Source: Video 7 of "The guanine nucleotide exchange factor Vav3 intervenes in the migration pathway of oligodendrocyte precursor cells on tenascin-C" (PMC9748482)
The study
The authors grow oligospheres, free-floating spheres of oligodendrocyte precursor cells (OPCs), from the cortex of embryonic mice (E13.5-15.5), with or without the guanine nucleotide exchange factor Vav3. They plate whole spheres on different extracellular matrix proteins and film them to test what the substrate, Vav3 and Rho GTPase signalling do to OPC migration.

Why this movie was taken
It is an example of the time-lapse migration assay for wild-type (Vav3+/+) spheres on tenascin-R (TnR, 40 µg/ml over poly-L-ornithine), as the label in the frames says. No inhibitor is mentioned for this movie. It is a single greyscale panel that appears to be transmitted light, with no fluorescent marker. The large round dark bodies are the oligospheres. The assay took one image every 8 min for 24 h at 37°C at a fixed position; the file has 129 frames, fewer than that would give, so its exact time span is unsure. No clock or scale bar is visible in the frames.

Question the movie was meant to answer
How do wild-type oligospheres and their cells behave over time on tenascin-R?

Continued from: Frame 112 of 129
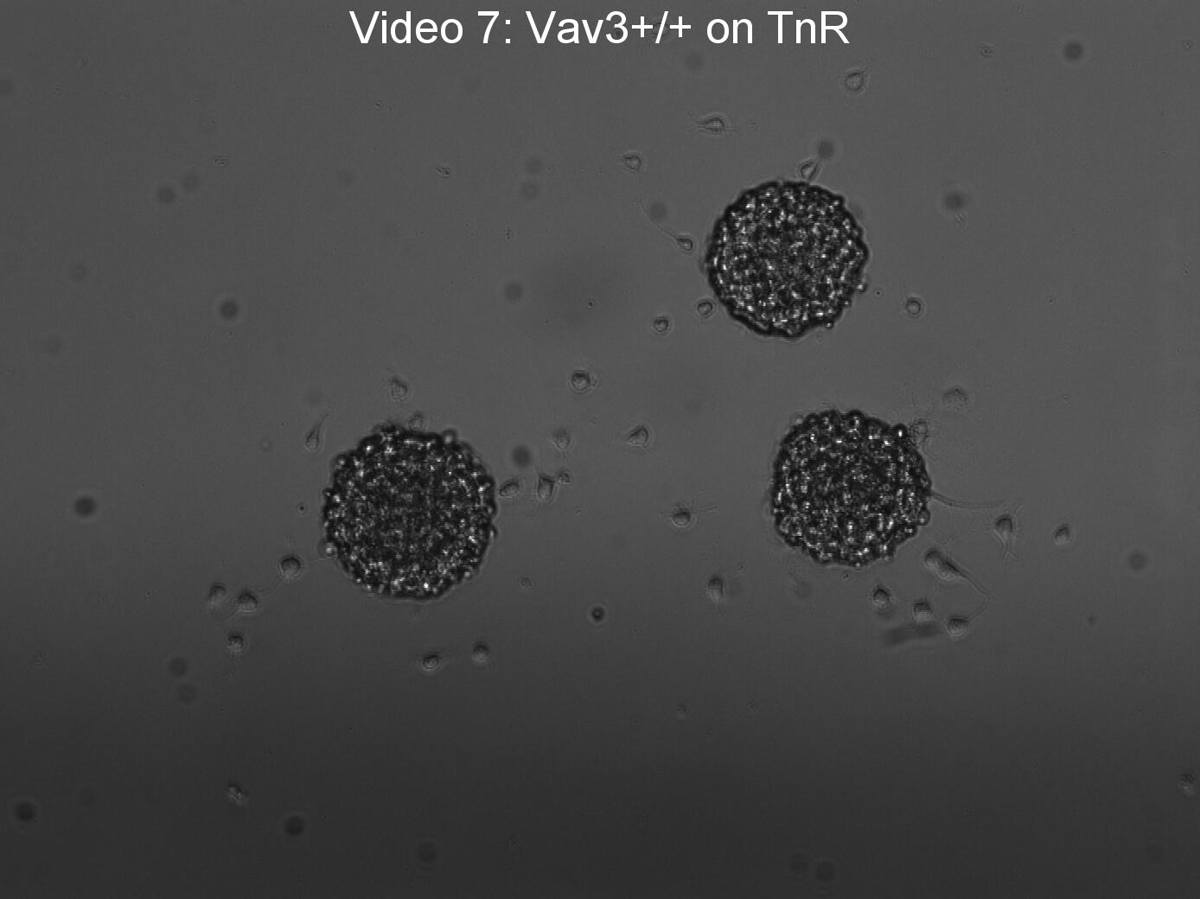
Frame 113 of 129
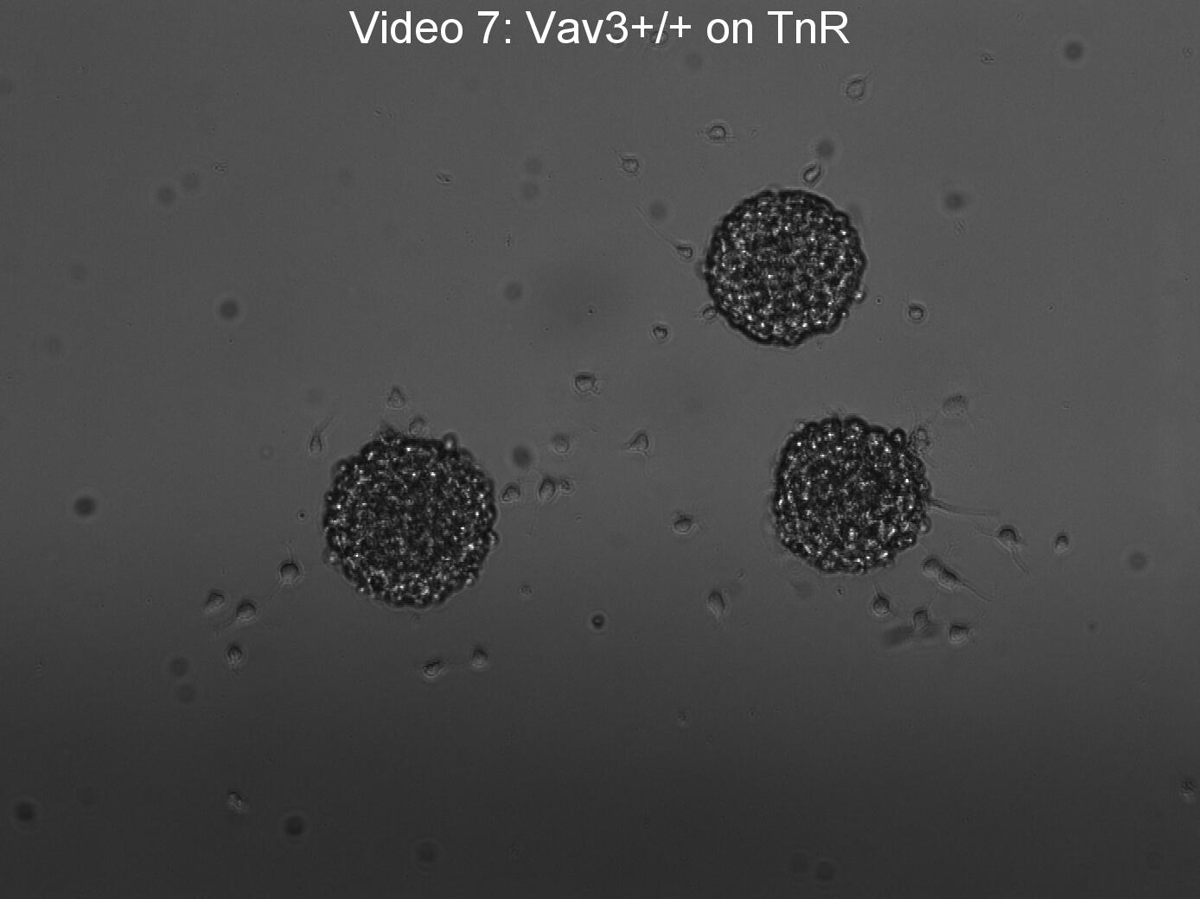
Over this interval, the OPCs mostly reshape their processes and travel little. Beside the upper sphere's lower flank, a free cell closes a narrow gap and now touches the rim, still carrying short processes; renewed cell-cell adhesion is probably starting, but it has not been reincorporated. At the top of the same sphere, the newly emerged soma loses its fork and becomes a compact teardrop just outside the rim, so that exit is holding.

The stalled emigrant between the middle and largest spheres withdraws most of the process that pointed back, without following it, so it wasn't committed to returning. Below the middle sphere's facing flank, another cell elongates and moves slightly further out, consistent with renewed polarity. The middle sphere's far-side protrusion shortens slightly, still without a soma.

The spheres and settled particles jump together, which is field displacement.

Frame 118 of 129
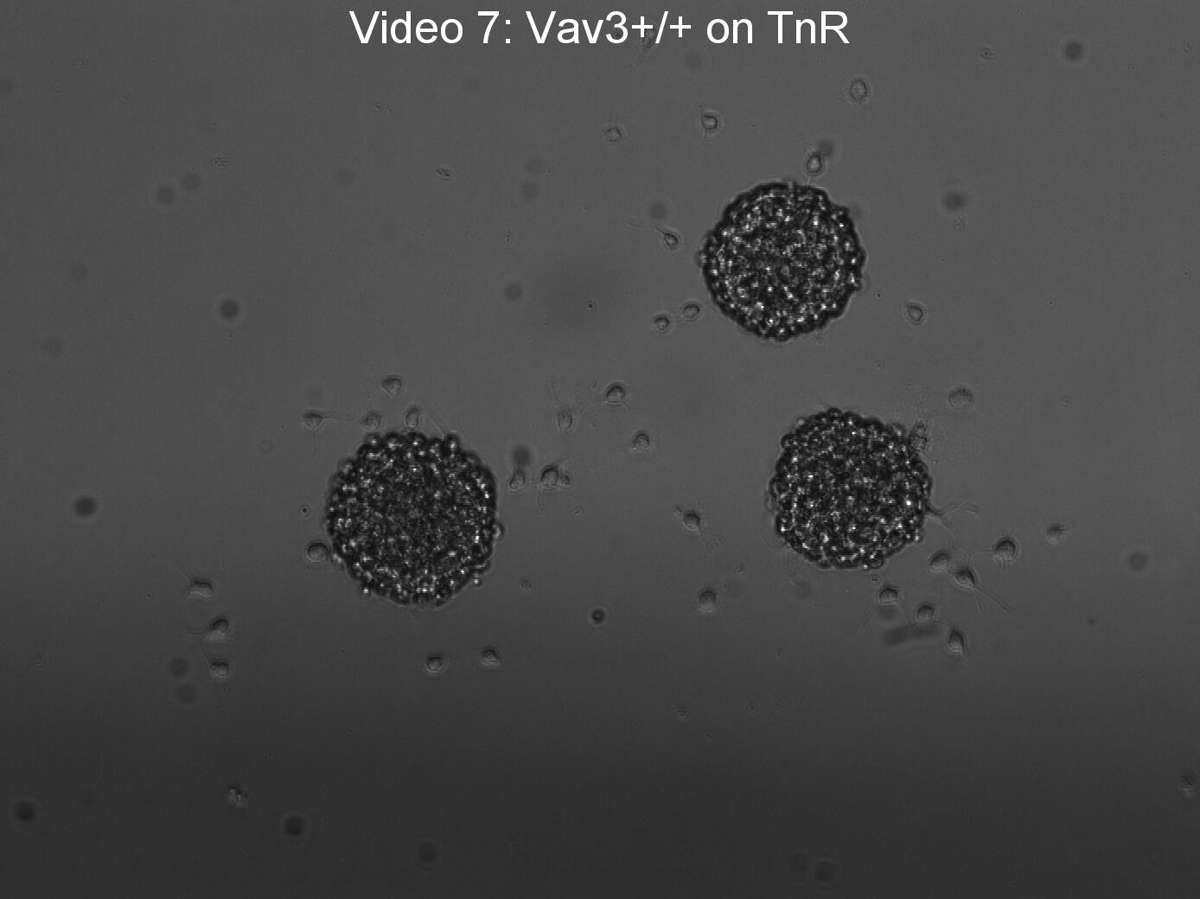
Free OPCs are now dispersing further while rim contact keeps being made and broken. In the largest sphere's arc, the three outer cells move outward, yet the innermost steadily returns, rounds up and lies against the rim, so neighbouring cells go opposite ways at the same time. The upper sphere shows the reverse: the lower-flank cell that had touched the rim pulls clear by frame 116, so the renewed adhesion I thought was starting did not hold.

Several cells travel along their own processes. One beside the upper sphere advances behind a long leading process. Below the middle sphere's far flank, two touching cells separate by frame 118, the outer one extending a process outward. The cell crossing the central gap stretches at frame 114 and continues toward the middle sphere, whereas the stalled emigrant stays put.

The largest sphere has another cell just off its upper flank. The middle sphere's far-side protrusion shortens sharply around frame 116 with no soma seen emerging, probably because its adhesions did not mature enough to bear traction.

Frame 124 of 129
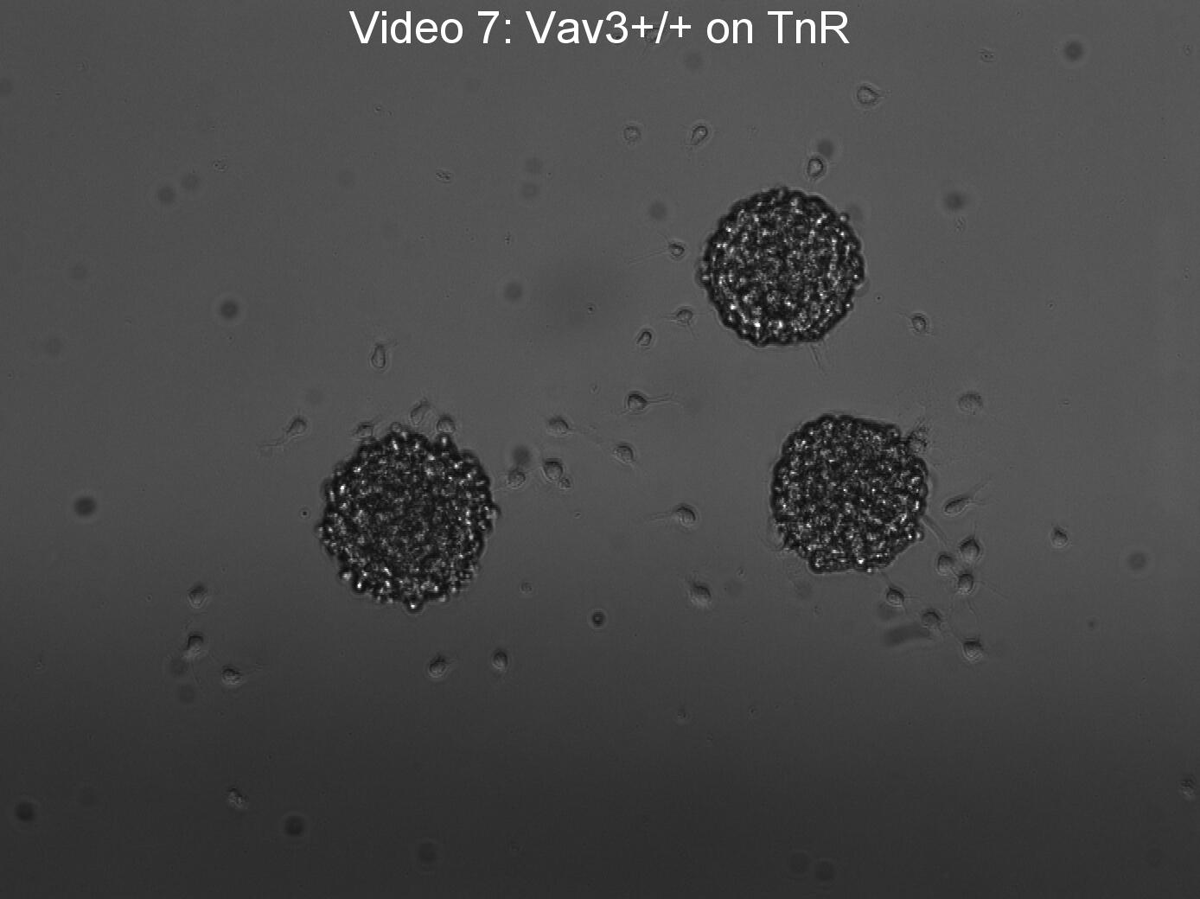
The middle sphere's far-side protrusion has now probably released its soma. It darkens and thickens by about frame 122, and by 124 an additional spindle-shaped OPC with thin processes lies clear of the rim there. I took its shortening as failed adhesion, but repeated probing there seems to have preceded traction. The upper sphere sends fine processes toward the middle sphere from frame 121, with no soma yet.

Return is also completed: the arc cell against the largest sphere's rim is no longer distinct by about frame 121, probably reincorporated, while a neighbour moves outward. Above that sphere, one emigrant travels clearly away as another cell bulges from the rim.

The stalled emigrant between the middle and largest spheres swaps its backward process for one toward the largest sphere by frame 122, yet its soma barely moves. Likewise, the cell beside the upper sphere drifts rimward despite its outward process. Process direction therefore doesn't guarantee travel; sustained traction is probably also needed.

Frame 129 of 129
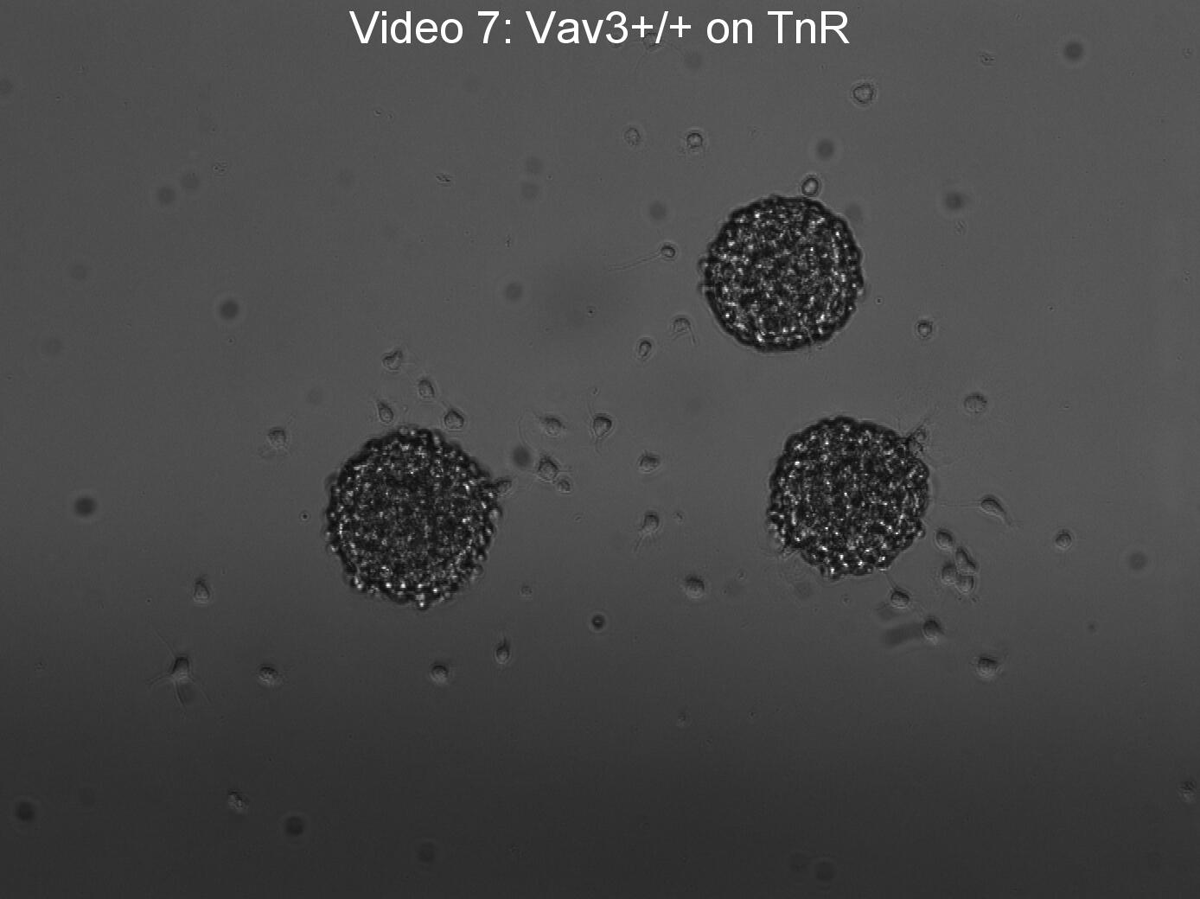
Piecemeal release still outpaces return as the movie ends, and one emigrant probably divides. Beyond the middle sphere's far flank, a free OPC withdraws its processes, rounds up by frame 126, becomes elongated and granular at 127, and is replaced by two smaller touching cells at 128. This looks like mitosis, though fragmentation of a dying cell is not fully excluded; if so, part of the free population arises outside the spheres. Close by, a rim process at frames 124-126 releases a soma by 128, again process first.

On the largest sphere's upper flank, three OPCs that hugged the rim now stand clear, and the cell newly freed from the middle sphere's far flank travels outward. Return persists too: the cell above the upper sphere, whose exit had seemed to hold, settles back against the rim, as does one on the largest sphere's side facing the middle one.

The stalled emigrant finally advances toward the largest sphere along a lengthened process. Above it, the cell that had been heading for the middle sphere retracts its long leading process by frame 126 and turns back. Another moves oppositely, so no shared cue is evident.

On tenascin-R, these wild-type spheres shed a sparse, scattered population of motile OPCs, while cohesion keeps their cores compact. Vav3's contribution needs the knockout comparison.

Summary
Each oligosphere is held together by adhesion between OPCs, while rim cells grip tenascin-R, pull outward and leave singly. At 8 min per frame without interruptions (unconfirmed), the movie spans about 17 h. The spheres start bare. Fine rim processes and the first exit, from the largest sphere, both appear by frames 4-6 (under 1 h); the upper sphere releases cells from about frame 20 and the middle one, clearly, from frame 34 (about 4.5 h). By frame 65 (about 8.5 h), roughly 20 cells lie outside. From frame 6 onward, many exits follow one order: a process reaches out, a soma stretches along it and the cell comes free. This probably reflects adhesion under the process followed by actomyosin pulling. Returns to the rim accompany exits from about frame 17 (about 2 h). Near the end, one free cell probably divides (frames 126-128). By frame 129, roughly 35 cells are scattered within about 1.2 sphere diameters of the rims, with no common direction, while the cores stay round and compact.

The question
Partly answered. On tenascin-R, these wild-type spheres adhere enough to shed motile OPCs continuously, but the population stays sparse. Cells leave individually, pause, reverse and sometimes rejoin, and the spheres neither flatten into a sheet nor fuse. Frame 1 shows no emigrants, frames 3-13 the first traceable exits, frames 15-19 and 34-38 early returns, frame 65 release from all three spheres, frames 84-95 further returns and frame 129 the final scatter. Sparse release fits earlier reports that tenascin-R promotes oligodendrocyte adhesion but blocks OPC migration [PMC9179356]. The study's wild-type movie on poly-D-lysine shows a visibly denser halo around its single sphere, but one sphere is not a comparison. Three spheres in one field, with an uncertain time span and no scale bar, cannot give reliable speeds or typical variation. Without matched substrates or Vav3-deficient spheres, the movie cannot show what tenascin-R, Vav3 or Rho GTPases contribute.

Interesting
Emigration is reversible from the start. Cells settle against the rim and become indistinct (frames 17-19, 36-38, 41-46, 84-95, 110, 121), perhaps because they retain cell-cell adhesion. I'm confident of the returns, less so of reincorporation. Mosaic-labelled spheres imaged in three dimensions, with cadherin blocking, would test this.

Exits recur at nearby rim sites, including the largest sphere's side facing the middle one (frames 24, 62, 111) and the middle sphere's lower flank. Early cells might deposit matrix or loosen neighbouring contacts, but chance is possible; confidence is low to moderate. Mapping exits against random rim positions, then ablating early emigrants, would help.

Process direction and travel are often uncoupled: the stalled emigrant between the middle and largest spheres reverses its process by frame 122 but travels only later, and its neighbour retracts a long leading process and turns back. Adhesion maturation or contractility may limit traction more than protrusion does. I'm fairly sure of the behaviour, not its cause. Traction-force microscopy with RhoA and Rac1 activity sensors, with and without ROCK inhibition, could separate these possibilities.

